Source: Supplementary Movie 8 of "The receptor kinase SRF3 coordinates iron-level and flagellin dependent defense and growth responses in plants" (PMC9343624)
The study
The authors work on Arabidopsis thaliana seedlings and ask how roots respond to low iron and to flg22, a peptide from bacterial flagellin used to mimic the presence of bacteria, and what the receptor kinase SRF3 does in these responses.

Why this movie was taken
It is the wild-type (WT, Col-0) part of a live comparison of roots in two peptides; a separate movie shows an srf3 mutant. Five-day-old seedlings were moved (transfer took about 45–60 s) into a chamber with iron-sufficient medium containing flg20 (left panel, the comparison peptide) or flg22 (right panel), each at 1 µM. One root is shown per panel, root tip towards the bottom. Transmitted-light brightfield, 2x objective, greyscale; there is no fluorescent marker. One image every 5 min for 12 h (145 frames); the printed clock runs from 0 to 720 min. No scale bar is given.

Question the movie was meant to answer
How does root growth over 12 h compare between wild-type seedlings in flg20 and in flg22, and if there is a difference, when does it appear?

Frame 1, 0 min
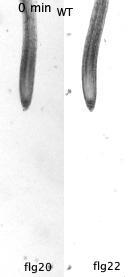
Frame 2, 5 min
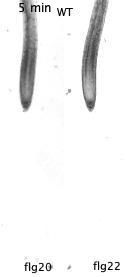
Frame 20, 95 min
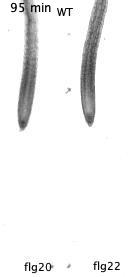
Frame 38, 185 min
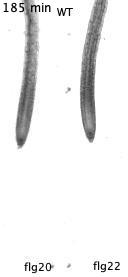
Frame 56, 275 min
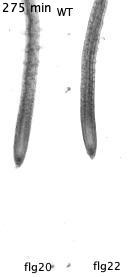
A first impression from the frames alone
The wait between the end of elongation and hair outgrowth starts long, longer in flg22, then collapses in both roots. Seen: no clear hairs occur in either root at the start. The first flg20 bumps appear near 185 min, on tissue that was about five root widths behind the tip at clock 0, so it should have stopped elongating within roughly the first hour. Tissue at a similar starting distance in the flg22 root makes clear hairs only at about 325-365 min, although up to about ten widths of root lie behind its tip by 275 min. The flg22 hairs then appear over a two- to three-width stretch within a short time, and the hair front moves tipward faster than the tip grows. Late in the movie, new bumps in both roots form within about an hour of the tissue coming to rest. Inference: hair initiation may be paused by transfer or medium change and then released, with flg22 prolonging the pause. This would be a hair-specific effect separate from growth rate, and a shorter growth zone alone would not explain it. Alternatives are different starting stages of the two seedlings, or hairs hidden by focus. Established: hair initiation depends on auxin, ethylene and ROP signalling, and is sensitive to environment.

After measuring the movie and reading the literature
Hairless root stretch after seedlings are moved
In two of two roots whose older hairs were in view, hairs made before the seedling was moved to the imaging chamber did not get longer, a sparse or bald stretch stayed below them, and new hairs started hours later; the cause, and any extra effect of the bacterial peptide flg22, is untested.

The claim cannot be fully tested here: there is no untransferred seedling, one root per condition, and no fls2 mutant. Transfer as the cause is therefore inferred.

Root hairs normally emerge soon after an epidermal cell stops elongating. The first reader saw late first hairs in Movie 8, later in flg22, followed by a collapse of the wait.

I followed tissue by image correlation and compared arrest with first bulge. The late first hairs are real in 2 of 2 roots. In flg22, tissue resting by about 30 min waited 295-350 min at all four settings, and 4 of 5 bins across 2.7 root widths then lit at 310-330 min. In flg20 the early wait was 115-135 min at the sensitive setting. The collapse is not secure: it weakens or vanishes at stricter settings, flg22 stays mostly at 95-175 min, and 4 of 6 other 12-h roots show no decline. The reader's arrest time for the first flg20 hairs was also too early.

Movies 6 (iron-sufficient) and 10 (flg22) show hairs made before transfer. In 2 of 2, those hairs do not extend over 16 h while new hairs do; between them a stretch stays sparse in mock and bald in flg22. It spans 1.8-4.3 widths in mock and 4.0-7.8 in flg22, larger in flg22 at 9 of 9 matched settings. New hairs register at 3 h in mock and 5 h in flg22 (7 of 9 settings).

In 12-h roots with early-arrested tissue in view, the first hairs are clearly late or missing in 3 of 6, including Movie 2 +Fe without flg22; one is modest, one mixed, and Movie 1 +Fe speaks against it. So flg22 is not required and severity varies. My inference, at about 65%, is a reset at transfer: growing hairs stop, and tissue maturing then makes few or late hairs. Mechanism is untested.

flg22 prolonging it is possible, about one in four. Both pairs point that way, but the flg22 root grows more slowly, a root without flg22 waits as long, the excess is small at one setting, and published work is reported to find no significant flg22 effect on Arabidopsis hair formation (PMC8117018).

Fig. 6b and Supplementary Fig. 9d-g plot length only, and the text passages searched report no hair timing. What is left as new is the timing and extent of the hairless stretch. Deciding test: score it in all the authors' roots (over 20 per condition), with untransferred, mock-transferred and fls2 seedlings.

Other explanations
1) Root-to-root or stage difference. For: one root per condition; Movie 2 +Fe, without flg22, waits as long as the flg22 root, and Movie 1 +Fe hardly waits. Against: stage alone does not explain a bald stretch between two haired zones. About 20% for the wait; about 45% for the flg20/flg22 difference.
2) Focus, clipping or threshold. For: the late decline changes with setting. Against: sharp flg22 edges; gap also in unclipped Movies 6 and 10 at 9 of 9 settings. About 5% for the long first wait; about 40% for the late fall.
3) Slower growth alone. For: flg22 tip 8.7-11.4 v 11.2-14.6 px/h; with hairs at a similar distance from the tip a slower root gives longer lags. Against: first-front distances of 117-170 px and tissue that stays bald. About 10%.
4) flg22-only block. Against: roots without flg22 also pause. <5%.
5) A pre-transfer event (for example handling of the plate) made the gap. Not excluded; about 5%.

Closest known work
Nearest opened: PMC8117018 (passages). Barley moved to 1 uM flg22 has longer hairs after 2 days; it states that in Arabidopsis flg22 does not significantly affect root hair formation, citing Pecenkova 2017 and Okada 2021. Same: peptide, dose, transfer. Differs: end-point hair length, no emergence timing, no bald stretch in the passages. It counts against a strong flg22 effect.
PMC11148066 RoPod (passages): moving seedlings to slides raises autophagy within 1.5 h, so handling is a measurable stress. No bald stretch in the passages read.
PMC5626561 (passage): flg22 and AtPep1 in roots; hairs only as a zone mark.
PMC5591418 (Pecenkova 2017): tried, not available.
PMC10902123, PMC9363702, PMC9499291: search results only, not opened.
Left as new: the timing and extent of the hairless stretch after transfer, in 2 roots with old hairs in view. Nine searches returned no description, but practitioners may know it.

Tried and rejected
Far-edge darkness, 9-12 px: reports late. Peak-based lags: check only; Movie 9 flg22 gave a false peak from debris. First tracking run failed on array size. Collapse of the wait as a general rule: rejected. At the sensitive setting Spearman is -0.84, -0.66 (Movie 8), 0.04, 0.44 (Movie 9), 0.16, -0.73 (Movie 1), -0.48, 0.09 (Movie 2). Against flg22: in Movie 9 the srf3 flg22 root has the shorter lags, about 25-80 v 50-140 min mostly in flg20, but in tissue arresting after 260 min, so it does not test the first wait. Restart in Movie 10 reads 2 h at one loose setting. Movie 2 -Fe tip tracking is noisy to about 170 min. Late bins (arrest >480 min) left out of trends because the movie ends. Could not run: untransferred control, replicate roots, fls2, other unopened movies (limit reached).

